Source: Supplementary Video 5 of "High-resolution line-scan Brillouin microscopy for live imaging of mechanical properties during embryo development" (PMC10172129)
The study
The authors build a microscope that measures Brillouin shift (a small frequency change of scattered light, related to the elastic properties of the sample) along a whole line at once, using 780 nm light, and combine it with light-sheet fluorescence (SPIM). They try it on fruit fly, ascidian and mouse embryos.

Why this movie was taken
It is the long-term test on a light-sensitive preimplantation mouse embryo, filmed from the late 8-cell stage in the orthogonal illumination geometry at less than about 15 mW. Left: SPIM, membranes red (Myr-Palm-iRFP), nuclei blue (H2B-mCherry). Right: Brillouin shift map of the same embryo, colour scale 3.50 (dark) to 3.95 GHz (bright yellow). Both are maximum intensity projections. Volumes were taken about every 75-90 min for about 46 h; each Brillouin volume took about 13 min, then about 16 min after 26 h, when the imaged volume was enlarged. Clock in h:min; scale bars 30 µm.

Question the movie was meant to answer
How do the embryo and its Brillouin shift map change over about two days of repeated imaging, and does the imaging affect development?

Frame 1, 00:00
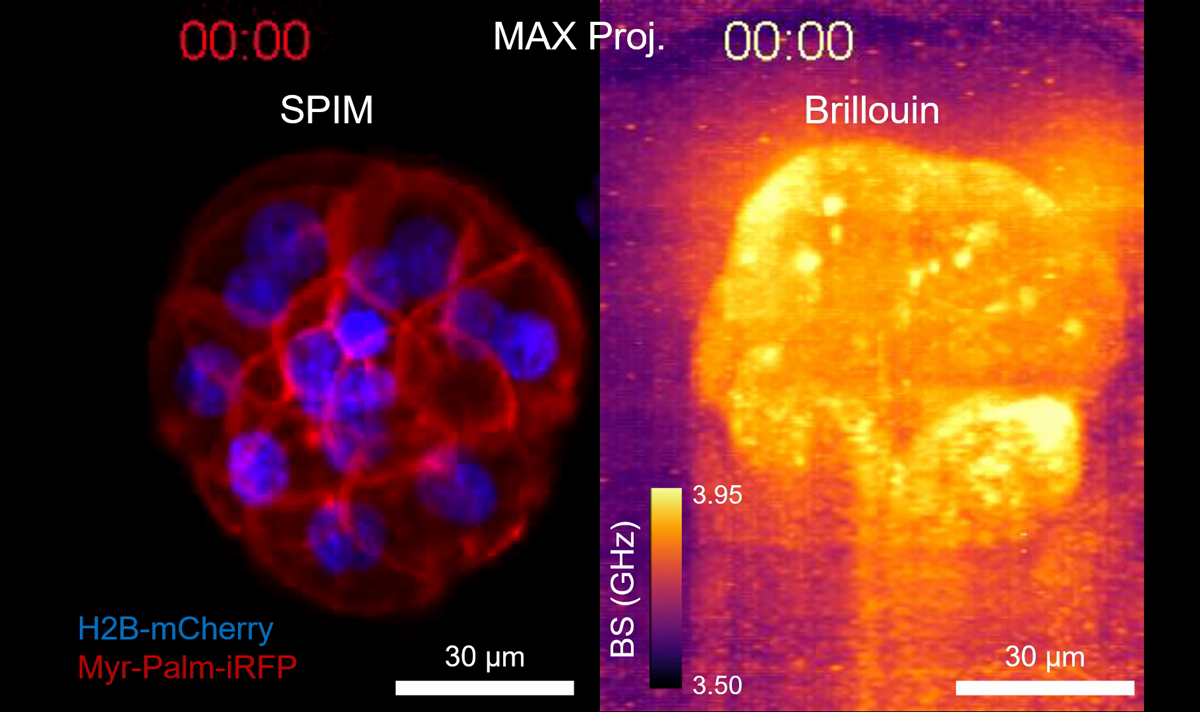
This is a preimplantation mouse embryo, a small ball of blastomeres that divides without growing much. At compaction, E-cadherin adhesion and cortical actomyosin draw the cells together. Polarised outer cells then mostly become trophectoderm, which seals the surface and pumps ions and water inward to form the blastocoel, while enclosed cells form the inner cell mass. The experiment asks whether this programme survives two days of repeated imaging, and how the Brillouin shift changes alongside it. That shift reflects longitudinal modulus at GHz frequencies together with refractive index and density, so it is not a direct readout of tissue stiffness.

The embryo already looks compacted: Myr-Palm-iRFP marks cells pressed along shared contacts beneath a fairly smooth outline. I count about 14 H2B-mCherry nuclei, some overlapping, so it is probably completing the 8-to-16-cell division round, slightly beyond the nominal late 8-cell stage. Several nuclei lie centrally, but a projection cannot prove those cells are internal. No clear blastocoel is present.

The cells have a higher shift than the surrounding medium. Small high-shift spots may be lipid-rich or otherwise dense cytoplasmic material. The far side of the embryo dissolves into streaks, probably from optical losses, so its apparent shape there should not be read as mechanics.

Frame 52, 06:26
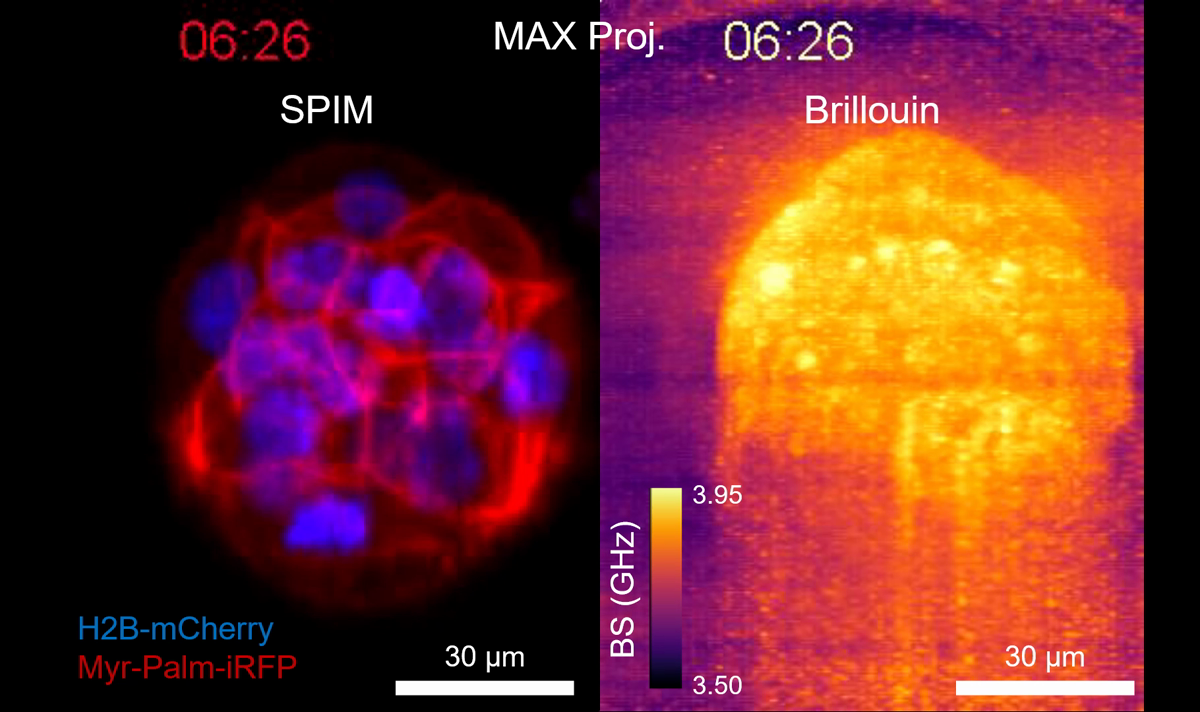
The embryo keeps dividing and reshaping under repeated imaging. Between about 02:34 and 03:51, a superficial cell probably divided: its single large H2B-mCherry nucleus gave way to two small, bright ones, one in a cell bulging from the surface and the other deeper. A roughly radial division like this can place one daughter inside, but the projection cannot establish their fates. By 05:09 the nuclei had probably decondensed, and by 06:26 the bulge is largely drawn back into the outline. Renewed adhesion and cortical tension probably explain this recompaction.

Another cell, opposite the former bulge, has now entered mitosis, its chromatin condensed into a bright, plate-like mass. By contrast, one compact central H2B signal persists for hours, too long for normal mitosis; it could be a polar body or a pyknotic nucleus.

No blastocoel is evident. The Brillouin shift dips across the whole map at 03:51 and then recovers, so the bulge's low shift cannot be assigned to softening.

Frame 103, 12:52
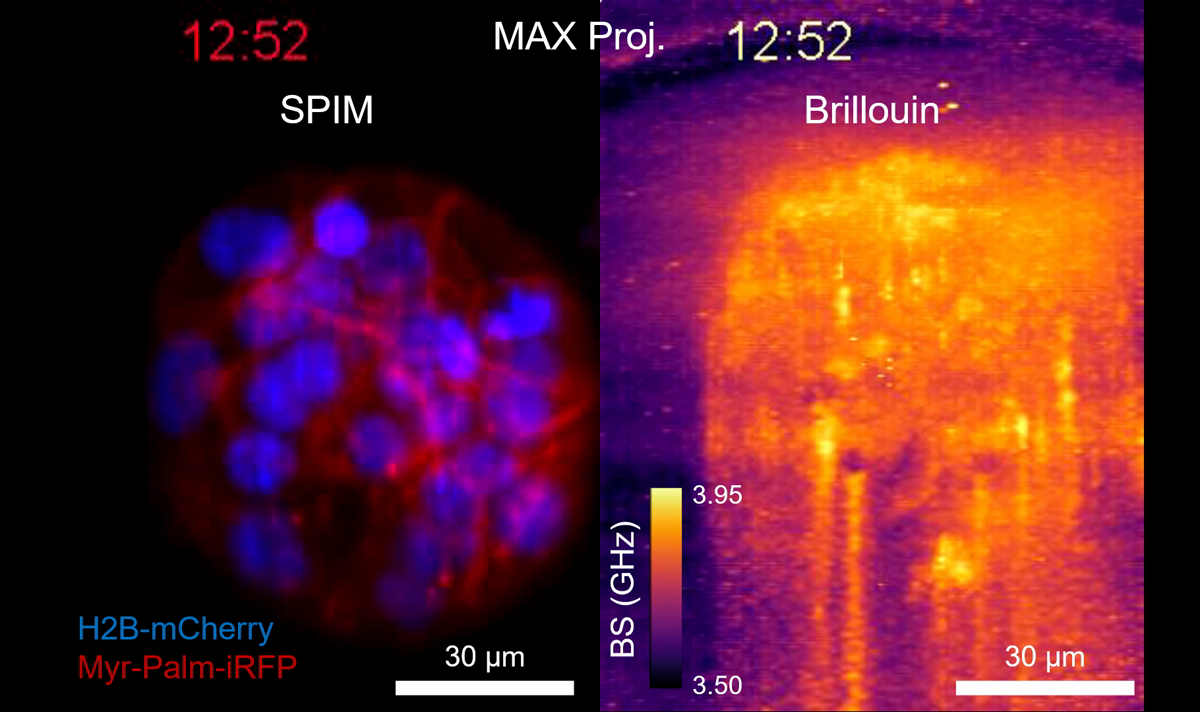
The embryo is most of the way through its 16-to-32-cell round: H2B-mCherry nuclei rise from roughly 14 to about 25, and they get smaller, as expected of cleavage without growth. The mitotic plate at 06:26 is gone by 07:43, and other condensed figures follow, including an irregular, probably prometaphase mass at 11:35 near where two paler nuclei lie at 12:52. This staggered cycling argues against arrest by the imaging. Nuclei rearrange too much between volumes, probably partly through embryo rotation, to trace lineages.

The compact, intensely H2B-positive body noted earlier probably persists without dividing, still about 8 µm across, and is carried from the centre of the projection toward the margin. A high-shift patch moves with it from 07:43 to 12:52, at least 0.04-0.09 GHz above the surrounding tissue, which supports a dense polar body or dying cell, probably superficial. The brightest map, at 10:18, is no guide to its density, because the medium's shift rises by about 0.04 GHz in the same volume.

At 12:52 a nucleus-free, membrane-poor pocket has appeared off-centre, and a single plane of this embryo shows it as a small dark hole between cells. Fluid accumulation, the start of a blastocoel, is likely, but the optical signal degrades there, so its low shift alone is not proof.

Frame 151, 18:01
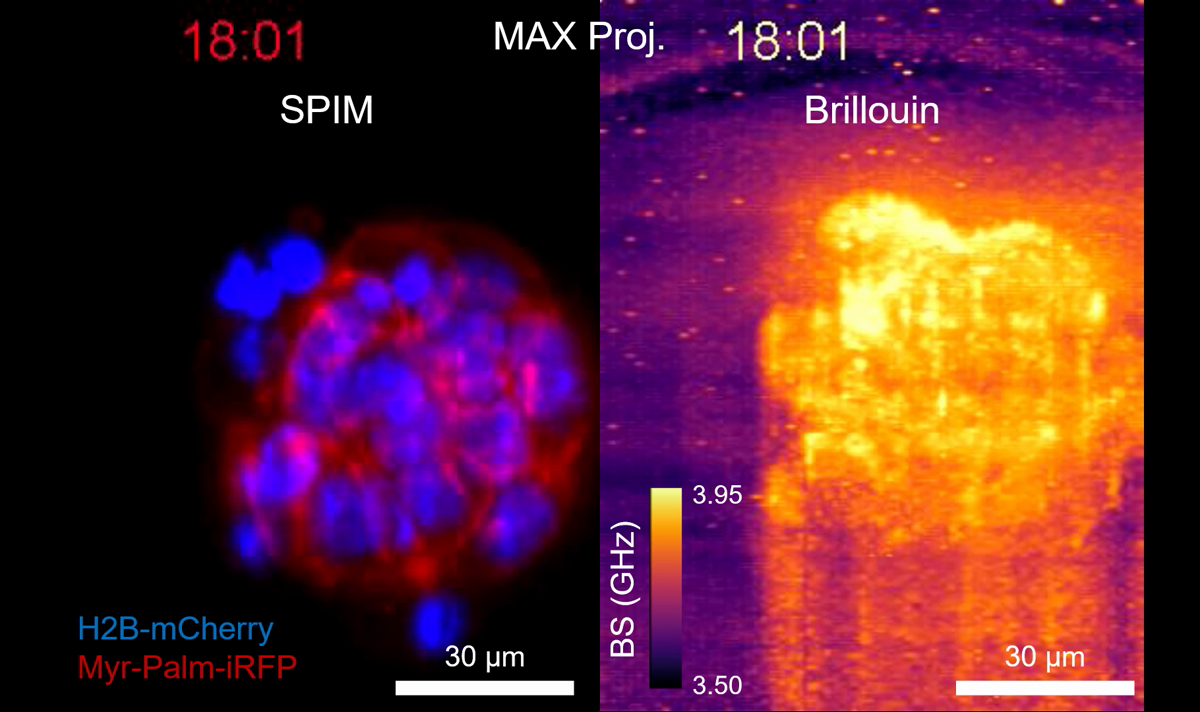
The embryo cavitated and then collapsed. By 14:09 a nucleus-poor space had opened on one side, and by 15:27 it was a large blastocoel, crossed in projection by a few wall nuclei and bordered by a compact cell mass with a strong Myr-Palm-iRFP boundary. This supports the fluid reading of the 12:52 pocket. Probably ion pumping drew in water behind tight junctions. The cavity's Brillouin shift was below that of the cell mass, as expected for dilute fluid.

By 16:44 the cavity had mostly emptied, and at 18:01 the cells are packed into a smaller ball. Blastocysts often collapse when the trophectoderm seal leaks or contracts, for example around mitosis, but phototoxic stress is also possible; re-expansion would argue against lasting damage.

The cell mass's shift had already risen by 15:27, so collapse alone cannot explain it. Condensed H2B bodies persist for hours at the margin, one irregular, and another now lies outside, probably polar bodies or dying, excluded cells.

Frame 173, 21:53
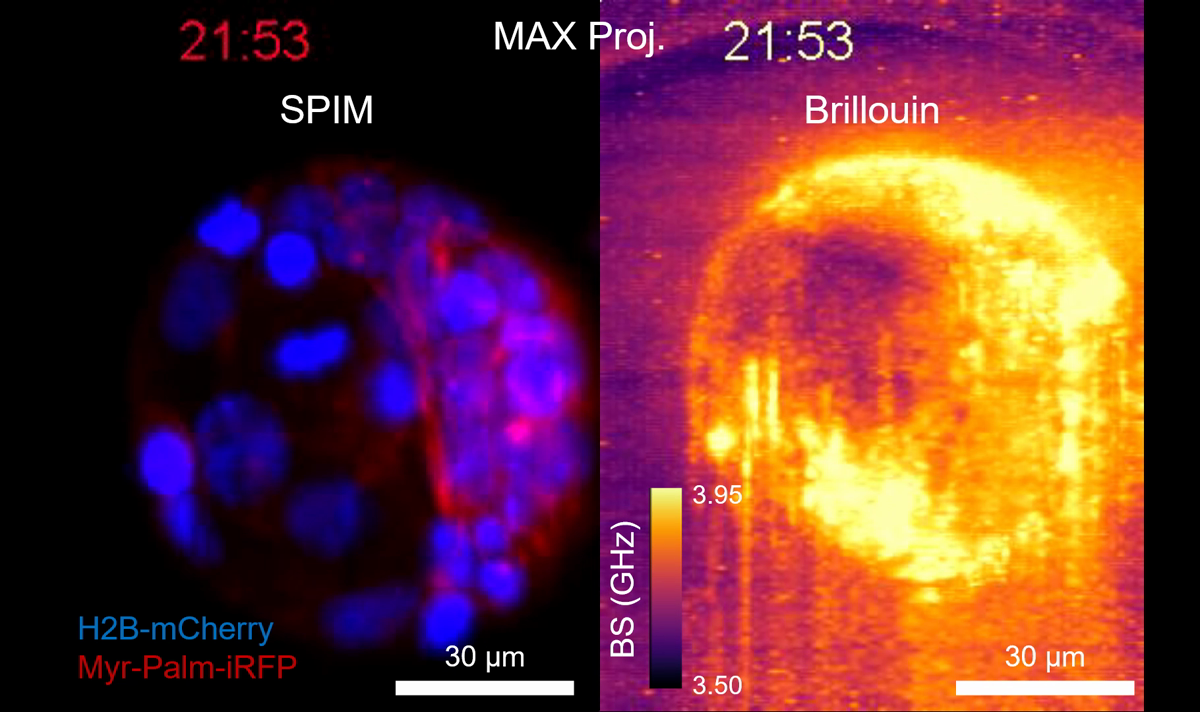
The embryo has re-expanded into a blastocyst, so the collapse was reversible and the trophectoderm can still seal and move fluid. A cavity reopened beside the cell mass by 19:18 and kept growing, and by 21:53 the embryo is about 80 µm across, up from about 60-65 µm. Probably Na⁺/K⁺-ATPase pumping, followed by osmotic water entry, raised the pressure again. The wall nuclei are pale and widely spaced, as expected of stretched mural trophectoderm. The inner cell mass and overlying cells form a crescent with a nearly straight Myr-Palm-iRFP boundary, perhaps flattened by that pressure.

A bar-shaped H2B mass over the cavity looks like a metaphase plate, probably in a wall cell; division continues without a collapse at this moment. Persistent dense bodies and small, possibly fragmented nuclei beside the cell mass suggest some cell death, whose cause is unclear.

The cavity's Brillouin shift is low beside the high-shift cell mass. The high-shift patch at its lower edge matches few nuclei and may be partly optical.

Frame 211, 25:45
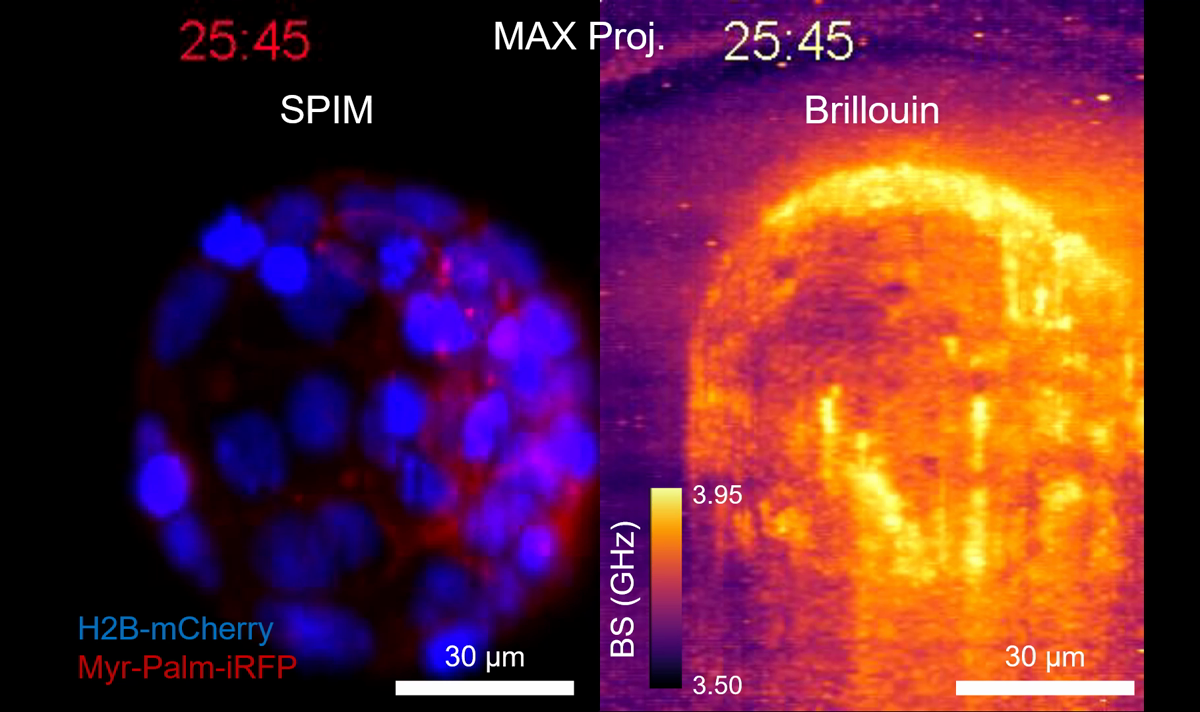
The blastocyst shrinks slightly and then refills, while its cells continue dividing. Its free wall draws in by about 4-5 µm by 24:27 in both channels, then returns to near its 21:53 position by 25:45. The straight cavity boundary is lost in projection from 23:10, but a single plane of this embryo still shows a compact cell mass with a smooth edge facing the cavity, so overlapping nuclei and dim membrane signal probably hide it.

The metaphase-like plate is gone by 23:10, when ragged condensed chromatin at the margins suggests other cells in prometaphase. By 24:27, more pale nuclei cross the cavity in projection, probably mural trophectoderm daughters. Mitotic rounding may have loosened the seal and let fluid out, but the timing is only suggestive. The small nuclei suspected of fragmentation do not persist as a cluster, so some may have been fresh daughters. Two dense bodies on the wall never divide, supporting dead cells or polar bodies.

By 25:45 the cell mass's Brillouin shift is about 0.04 GHz below its 21:53 value, but the medium has fallen by about 0.03 GHz too. Relative to the medium the cells have hardly changed, so this is mostly baseline drift, not softening.

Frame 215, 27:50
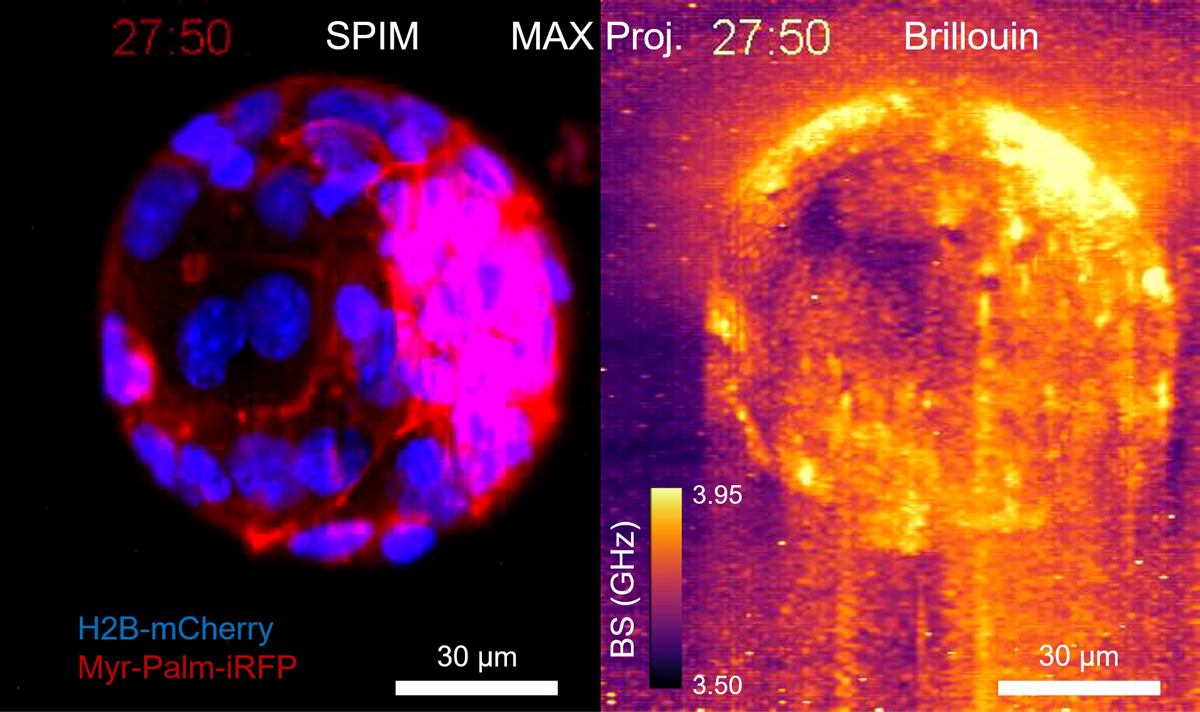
The blastocyst keeps its seal and continues to inflate. It now spans about 87-91 µm, against roughly 84 µm along its uncropped axis at 25:45, allowing for the new scale bar. Trophectoderm pumping probably sustains this slow growth without a new collapse.

The Myr-Palm-iRFP jump, saturated over the cell mass, coincides with the switch to a larger imaged volume, so it is probably a display or acquisition change. It reveals a polygonal mural trophectoderm outline around two pale nuclei. They held this arrangement at 25:45, so they may be daughters with an unresolved border, one binucleate cell, or superimposed cells. The compact cell mass again shows its smooth, nearly straight cavity border in projection.

The whole Brillouin map, medium included, drops by about 0.05 GHz with the same switch, so the darker cavity is not a change in its fluid. In a single plane the cavity stays within about 0.01 GHz of the medium and the cell mass about 0.21 GHz above it, both as at 25:45. The highest shift lies along parts of the outer wall. The lower diagonal band has faded, which argues against a stable stiff structure, and streaks still limit the reading there.

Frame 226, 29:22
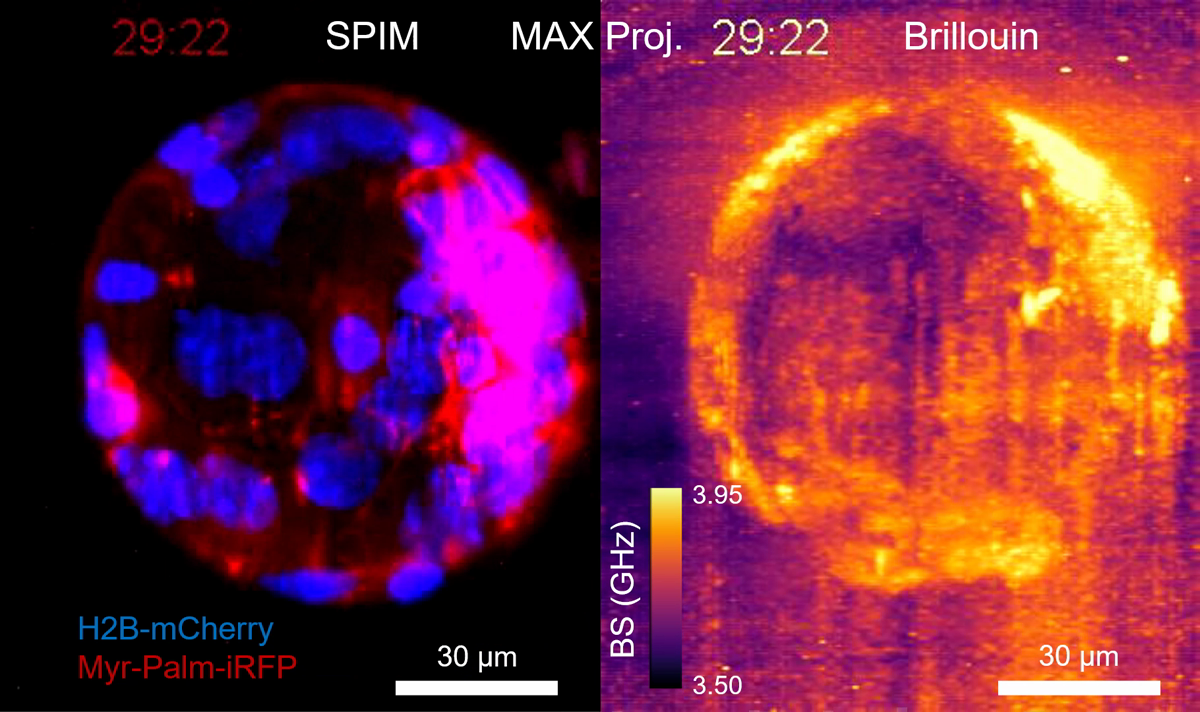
The blastocyst is now expanding faster, so the trophectoderm seal is holding while fluid enters. It measures about 93-96 µm, against 86-90 µm at 27:50, which is roughly a fifth more volume in 92 minutes if it is near-spherical. Ion pumping and osmotic inflow probably continue to outpace leakage. The compact cell mass now lies as a thinner, more curved cap against one wall, probably spread by cavity growth, although rotation could also change its apparent thickness.

Over the cavity, the two pale nuclei now overlap in projection and the polygonal Myr-Palm-iRFP outline has faded, so their cell arrangement remains unresolved. A pale, elongated wall nucleus is replaced nearby by a smaller, brighter one, perhaps condensing or seen edge-on. Striped nuclei suggest movement during acquisition, so division cannot be called.

The low-shift cavity has broadened inside a clearer high-shift rim, consistent with fluid enclosed by a cellular wall. The unlabelled zona could contribute to that rim, and streaks still obscure the lower half.

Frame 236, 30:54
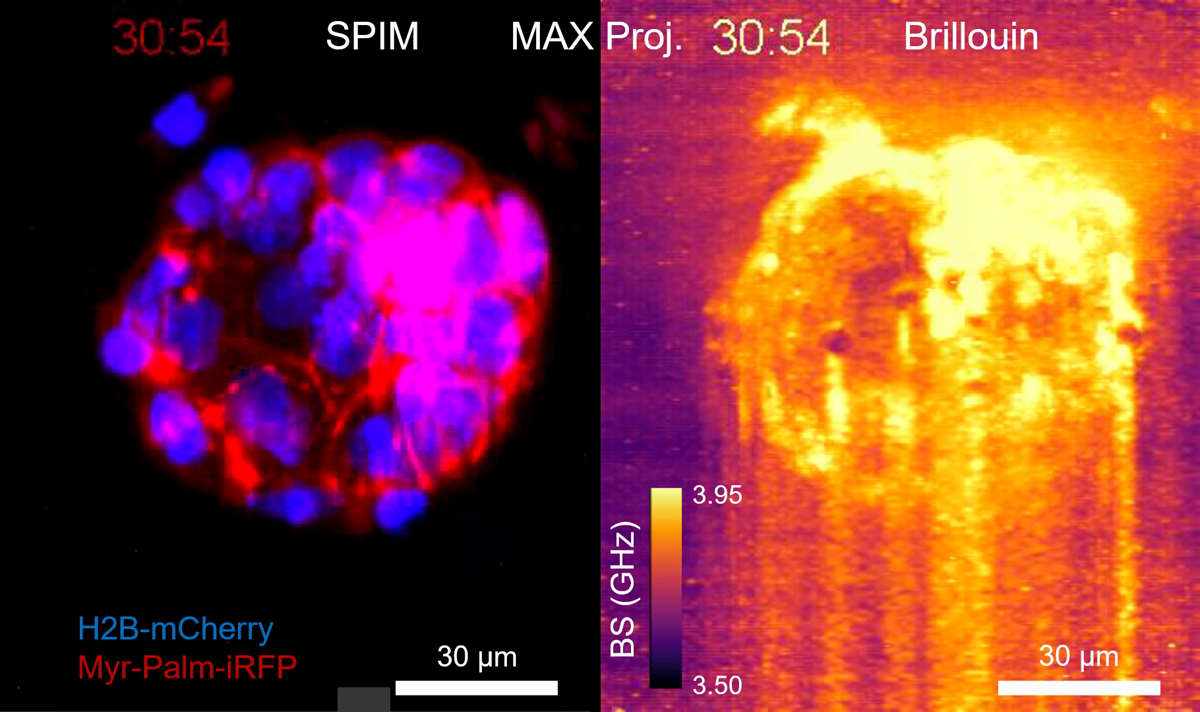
The blastocyst has partly collapsed, so the trophectoderm seal held at 29:22 was breached within the next 92 minutes. The embryo shrinks from about 93-96 µm to roughly 72 by 83 µm, losing perhaps two-fifths of its volume, mostly cavity fluid. Work in other mouse embryos links such collapses to tension and mitotic rounding weakening tight junctions. Rapid inflation makes overpressure plausible here, but imaging stress cannot be excluded.

As tension fell, the wall probably recoiled: its nuclei crowd together, and Myr-Palm-iRFP contacts thicken and become visible across the remaining cavity. A dense H2B body stays near the former wall position as the embryo withdraws, probably a polar body or dead cell left in the space beneath the zona.

The Brillouin map brightens strongly over the cell mass, but the medium also rises by about 0.04-0.05 GHz, so most of this is a shift of the whole map. Relative to the medium, the cell mass gains only about 0.025 GHz, and in a single plane the cavity fluid does not change. Recoiled, denser cells and more wall in the projection could explain that remainder without intrinsic stiffening. The bright rim retreats with the embryo, so it was mainly cellular rather than zona.

